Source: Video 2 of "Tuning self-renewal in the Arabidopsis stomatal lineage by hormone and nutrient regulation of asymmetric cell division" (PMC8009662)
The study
The authors use live confocal imaging of the Arabidopsis cotyledon (seed leaf) epidermis to ask how hormone and nutrient signals relate to cell polarity and to asymmetric and symmetric divisions in the stomatal lineage, the cells that give rise to stomatal guard cells and pavement cells.

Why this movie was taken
It follows the polarity protein BRXL2 in the mutant ctr1 G738R, a recessive point mutation in the kinase domain of CTR1, a negative regulator of ethylene signalling. Video 1 is the wild-type (Col-0) counterpart. Single panel: abaxial surface of a cotyledon 3 days post germination. Green: BRXL2-YFP from its own promoter. Magenta: cell membrane (RCI2A-mCherry, epidermal ATML1 promoter). White arrowheads label asymmetric divisions; yellow arrows label symmetric divisions. The printed clock (hours:minutes) runs from 00:00 to 11:20 in the frames supplied; the text gives 40 min intervals, the methods 30–45 min. Many file frames are repeats. Scale bar 10 µm.

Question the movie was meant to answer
Where is BRXL2 in these mutant cells over time, before, during and after each type of division?

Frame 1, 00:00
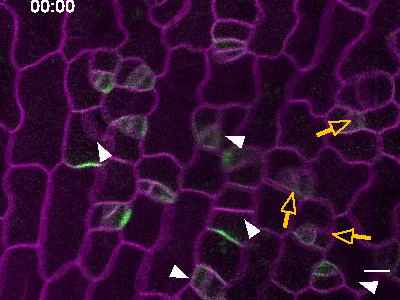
The young cotyledon epidermis is still producing its stomata and pavement cells. In the stomatal lineage, an asymmetric division normally yields a small meristemoid and a larger sister, the stomatal lineage ground cell. Known work places BRXL2 with BASL in a cortical crescent, usually far from the future division plane and inherited by the larger daughter, where the polarity complex helps make the daughters' fates differ. A meristemoid that becomes a guard mother cell then divides symmetrically into paired guard cells. CTR1 normally restrains ethylene signalling, so this kinase-domain mutant should signal too strongly; the movie asks whether BRXL2 still polarises and how it behaves through each division type.

At the start, polarity is clearly possible in the mutant. BRXL2 is confined to a short arc of cortex in a few cells, including a larger cell beside a small one and a compact cell where a slanted membrane, probably a recent division wall, lies away from the crescent. Other small lineage cells, including those marked for symmetric division, carry fainter, more even BRXL2, while most large pavement cells have almost none, consistent with lineage-restricted expression. A single time point cannot show whether each crescent is forming, persisting or fading.

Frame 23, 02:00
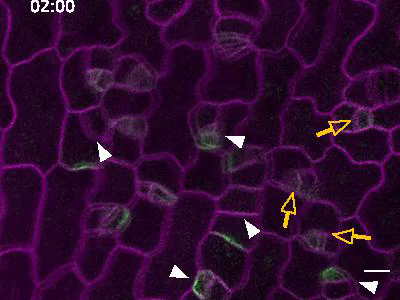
Polarity is building up in some lineage cells of the mutant while being held in others. In the lowest left cell marked for asymmetric division, BRXL2 goes from an almost even distribution to a concentration along one side. The central marked cell gains signal at its lower end, next to its neighbour. Both changes develop over successive time points, which fits progressive recruitment of BRXL2 to a cortical domain, probably ahead of division; no new wall is clear in either cell yet.

The arcs in the large cell and the compact cell stay on the same faces, so these domains keep their position for at least two hours. They weaken by roughly half, more than the fifth or so lost across the whole tissue, but softer membrane outlines there suggest focal drift contributes, so how much BRXL2 is lost is uncertain.

The cells marked for symmetric division have not visibly divided. Parallel membrane lines appear in two of them from 00:40, but outlines of several other cells double in the same way, so these probably come from small sample movements during imaging; one curved line is probably the middle cell's boundary with its larger neighbour. Their BRXL2 stays faint without an obvious crescent.

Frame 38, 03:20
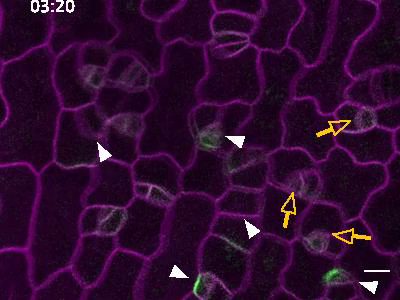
BRXL2 domains are now being dismantled in some cells while others strengthen, so each lineage cell runs its own polarity cycle. In the large cell, the arc on the face opposite its small neighbour fades stepwise until little remains. The compact cell's crescent also falls to a nearly even outline. Membranes there are now sharper, so the earlier caution about focal drift weakens and true loss becomes more likely. The large cell's layout suggests a stomatal lineage ground cell shedding its inherited crescent after division. In wild type the partner protein BASL stays polarised for more than six hours after division (PMC8512303), so this could be ordinary turnover.

The two lowest cells marked for asymmetric division instead concentrate BRXL2 into brighter, tighter arcs on one side, consistent with continued recruitment before division; neither shows a definite new wall. The central marked cell holds its modest lower enrichment.

Cells marked for symmetric division keep faint BRXL2 around their edges without a persistent crescent. The middle one's curved membrane is clearer and separates it from the larger cell beside it, so this is probably an older boundary rather than a wall between sister guard cells.

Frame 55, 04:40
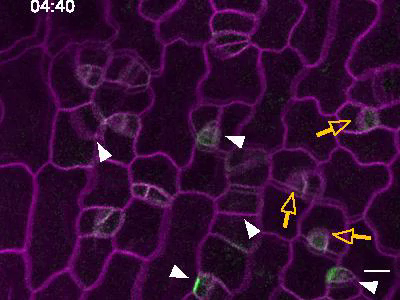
The two lowest cells marked for asymmetric division are holding their polarity. In the left one, BRXL2 stays in a sharp crescent on the same side. In the right one it stays on its original side but looks less compact, and neither shows a convincing new wall. A domain that persists for over an hour fits a maintained cortical scaffold that continually retains BRXL2, although turnover cannot be measured here.

Elsewhere, polarity keeps declining. The large cell's remnant opposite its small neighbour fades further, as does the compact cell's edge signal, supporting gradual loss. The central marked cell strengthens its lower BRXL2 arc at 04:00, then looks fainter there at 04:40, when its lower membrane is itself doubled and blurred, so the apparent dip is probably sample movement rather than loss of polarity.

Two cells marked for symmetric division gain diffuse BRXL2 across their faces without a crescent. This could be cytoplasmic protein or the outer cortex seen face-on. The middle marked cell keeps its curved boundary with the larger neighbour and still has little BRXL2.

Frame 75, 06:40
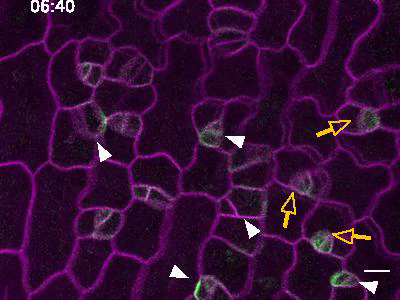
The marked cell just below centre has now divided asymmetrically. A membrane absent at 06:00 crosses one corner by 06:40, so cytokinesis completed, or nearly did, within one 40 min interval. The small corner daughter is probably the meristemoid. BRXL2 had been gathering faintly on the cell's far side since about 05:20 and now edges the larger daughter there, consistent with polarity set opposite the division plane and inherited by the larger cell, though far weaker than the crescents lower down.

The lowest cell marked for symmetric division gains BRXL2 through its interior from 04:40, and by 06:40 a slanted membrane splits it into two similar halves, so it has probably divided between 05:20 and 06:40. The rise could reflect new synthesis or cytoplasmic release around mitosis; afterwards one half is brighter.

The central marked cell keeps its lower arc, and a transverse membrane, faintly suggested since 04:00, is now distinct, probably a new wall opposite that arc. The left-hand marked cell builds BRXL2 where it abuts its small neighbour. Both lowest asymmetric cells keep strong crescents, and in the right one a faint oblique membrane appears by 06:00, away from its crescent, so it may be dividing.

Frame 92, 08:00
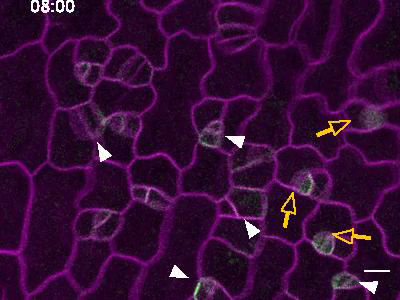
The central marked cell now has a clear internal membrane by 07:20, separating a small upper daughter from a larger lower one. BRXL2 lines the larger daughter's far edge, opposite the wall, and some also lies along the wall itself. This is the clearest case here of a domain present before division and kept by the larger daughter afterwards, although sharper focus may have revealed the wall late.

BRXL2 polarity is relaxing in other lineage cells. The lowest left cell marked for asymmetric division keeps a sharp crescent, whereas its right counterpart loses over a third of its peak, staying only mildly one-sided; its faint oblique membrane persists. The left-hand marked cell's enrichment beside its small neighbour dims by about a quarter but remains. The corner division's larger daughter keeps faint BRXL2 on its far edge plus some interior signal.

Among cells marked for symmetric division, the lowest keeps its dividing membrane as its BRXL2 dims, and the rightmost becomes diffuse as its outer face comes into view. The middle one gains BRXL2 along its curved boundary with the larger neighbour, a one-sided domain in a probable guard mother cell.

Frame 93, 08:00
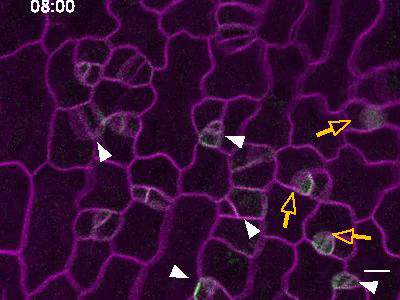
The tissue shows no new biology here: the clock still reads 08:00 and every cell, wall and BRXL2 domain is unchanged, so this is the same time point repeated. It cannot show that any domain is stable, or test whether the left-hand marked cell's dimming reflects real decay or a shift in focus.

The state at this moment still shows polarity differing from cell to cell. The lowest left cell marked for asymmetric division holds a tight BRXL2 crescent, while the larger daughter of the corner division keeps only faint BRXL2 on the side away from its new wall. The lowest and rightmost cells marked for symmetric division carry BRXL2 diffusely, without a crescent, whereas the middle one concentrates it along its curved boundary. This mutant can therefore still confine BRXL2 to one cortical face, but whether it does so at the normal rate or for the normal time needs the wild-type comparison.

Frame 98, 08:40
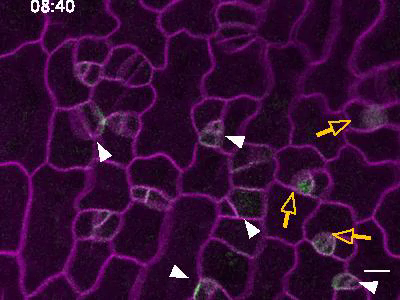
The middle cell marked for symmetric division has moved BRXL2 away from its curved boundary. The side-weighted signal of 08:00 is now mainly a compact patch inside the cell, with less along that membrane. This probably reflects release from the cortex around mitosis, which would fit a guard mother cell about to divide. A view of the outer cortex face-on could look similar, but the membrane signal around the patch is still dark, and no new wall is visible yet.

The larger daughter of the corner division keeps diffuse BRXL2 in its interior, with only weak signal at its far edge. The lowest left cell still holds its crescent on the same face, though fainter. Its right counterpart keeps its faint oblique membrane as the BRXL2 on its richer side falls further, so it has possibly divided and its domain is declining.

The left-hand marked cell's BRXL2 beside its small neighbour is back near its 07:20 strength, so the dip at 08:00 was probably a change of focus rather than decay. The rightmost cell marked for symmetric division stays diffuse and grows dimmer.

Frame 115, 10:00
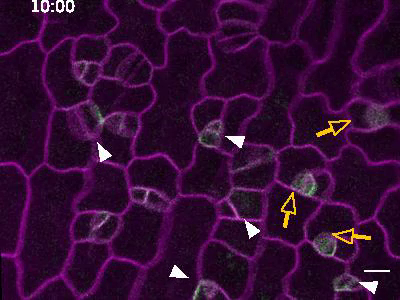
The middle cell marked for symmetric division has probably divided. The compact internal BRXL2 patch is gone by 09:20, and by 10:00 an internal membrane runs through what was a dark interior at 08:40, roughly parallel to the curved boundary. BRXL2 returns to the cortex at the same time, strongest along the lower part of that boundary in one half, with some in the other. Release from the cortex, then a new membrane and return, fits passage through mitosis, although the membrane is broad and a changing view of the outer cortex could contribute.

The lowest cell marked for symmetric division keeps its slanted dividing membrane, plain at 09:20 and weaker at 10:00 as more of its outer face comes into view. Its BRXL2 is spread through both halves and along their outer edges.

The lowest left cell marked for asymmetric division keeps its crescent on the same face. The central cell retains BRXL2 at the lower edge of its larger daughter, opposite the new wall, while the left-hand cell keeps its enrichment beside its small neighbour.

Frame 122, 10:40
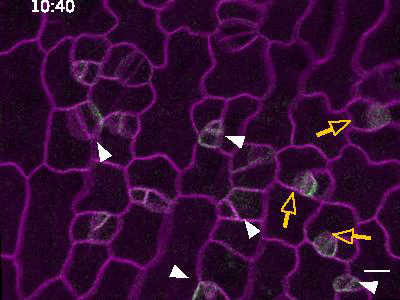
The middle cell marked for symmetric division keeps its BRXL2 concentrated at the cortex of one half. An arc persists along the lower part of the curved boundary, while the internal membrane seen at 10:00 is still there with weaker BRXL2 along it. A membrane that persists between time points makes a new wall more likely, and the BRXL2 is then shared unequally between two sister cells even though their division is marked as symmetric.

The central cell marked for asymmetric division keeps its wall, with BRXL2 mostly along the lower edge of the larger daughter and some along the wall. The lowest cell marked for symmetric division loses some of its diffuse BRXL2, and its slanted membrane remains faintly visible.

The lowest left cell retains a thin line of BRXL2 along its original side. Its right counterpart becomes dimmer and less one-sided, with weak signal along its oblique internal membrane, whereas the left-hand cell keeps its enrichment beside its neighbour.

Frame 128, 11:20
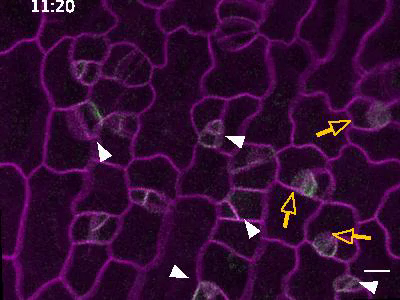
The left-hand cell marked for asymmetric division is sustaining its BRXL2 domain as polarity softens elsewhere. Its arc stays beside the small neighbour, narrower though somewhat dimmer, suggesting continued cortical retention for six hours, but no new wall accompanies it. In the lowest left cell, the side crescent is reduced to a thin, weak line on its original face. The middle cell marked for symmetric division keeps its internal membrane and a weaker arc along the lower curved boundary. Small-cell membranes look softer, so a change of focus could explain part of both declines.

The central marked cell keeps its wall as the BRXL2 on the larger daughter's far edge fades, about four hours after the wall became clear. The corner division retains its wall, with faint BRXL2 in the larger daughter.

Over 11 hours, this mutant still forms and loses BRXL2 domains and divides asymmetrically, with the larger daughter keeping the domain in the clearest cases. Two cells marked for symmetric division probably divided too. Whether polarity lasts abnormally long or short needs quantified comparison with wild type.

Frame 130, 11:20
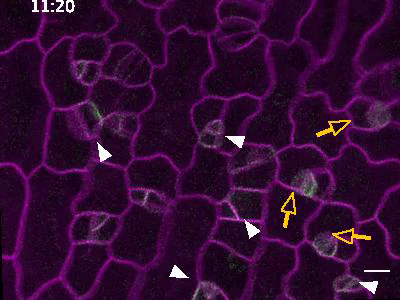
The tissue shows no new biology here. The clock still reads 11:20 and every wall and BRXL2 domain is unchanged, so this is the same time point repeated and says nothing about how long any domain lasts.

The final state still shows lineage cells at different stages of polarity. The left-hand cell marked for asymmetric division confines BRXL2 to a narrow arc beside its small neighbour, while the larger daughter of the corner division keeps only faint BRXL2 beyond its new wall. The lowest and rightmost cells marked for symmetric division carry it diffusely, without a crescent; the lowest has a probable dividing membrane, but the rightmost is seen only at its outer face, so its division cannot be judged.

The middle cell marked for symmetric division still has brighter BRXL2 along part of its curved boundary, and the lowest left cell keeps a little along its original side. These domains have weakened or become blurred by focus rather than clearly disassembled.

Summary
Stomatal lineage cells use a cortical BRXL2 domain to help make an asymmetric division's daughters unequal; in other work, the larger daughter inherits it (PMC10328556). Three sharp crescents at 00:00 had faded by 04:40, including one opposite a small neighbour and one away from a slanted wall. Meanwhile, the two lowest cells marked for asymmetric division built crescents: the left one kept its domain, weakening, to the end, while the right one peaked around 06:40, gained a faint oblique membrane, and then declined. A cell just below centre divided between 06:00 and 06:40, leaving a small corner daughter and a larger daughter with faint BRXL2. The central marked cell, with a lower arc since about 01:20 to 02:00, gained a wall distinct by 06:40 to 07:20, and its larger daughter kept the arc. Of the cells marked for symmetric division, the lowest filled with BRXL2 and probably divided by 06:40; the middle one released its cortical BRXL2 at 08:40 and probably divided by 10:00. Despite the CTR1 mutation, these cells can polarise BRXL2, lose that polarity and divide.

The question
The movie answers in large part. Before asymmetric division, BRXL2 lies on one cortical side (central cell from 02:00); afterwards it stays on the larger daughter's edge opposite the new wall, fading over about four hours. The corner division shows the same layout more weakly, its far-edge signal rising from about 05:20, before the wall at 06:40. Cells marked for symmetric division carry BRXL2 mainly through the interior before the wall appears, as in the wild-type movie, where the marked cell brightens throughout before its wall appears at 05:20. One mutant cell also holds a one-sided arc before and after its probable division. Mitosis itself falls between time points, and the rightmost cell's division cannot be judged. Whether the mutation alters polarity needs quantified comparison with wild type.

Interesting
1. The cell that divided at 06:40 had no strong crescent at 04:40, yet its far edge brightened step by step from 05:20 and peaked around division. Polarity may be set only an hour or so ahead, shorter than the few hours reported for BASL in wild type (PMC8512303), or most of the domain may lie out of focus. Confidence is moderate; full stacks every 5 to 10 minutes would distinguish these.

2. Around the left-hand marked small cell, BRXL2 disappears from the larger neighbour's far face by 04:40 and from 05:20 marks a different boundary. The small cell may be building a new domain rather than the larger cell keeping its old one. The change is clear, but ownership is uncertain because the membranes touch; mosaic BRXL2-YFP expression would identify the source.

3. The middle cell marked for symmetric division holds BRXL2 near one curved boundary, releases it at 08:40, and regains it on the same side with a probable new wall by 10:00. Residual polarity might persist in a guard mother cell and leave unequal sisters. Confidence is low to moderate, given possible focus effects; a guard mother cell marker, a mitotic marker and three-dimensional imaging in mutant and wild type would test it.

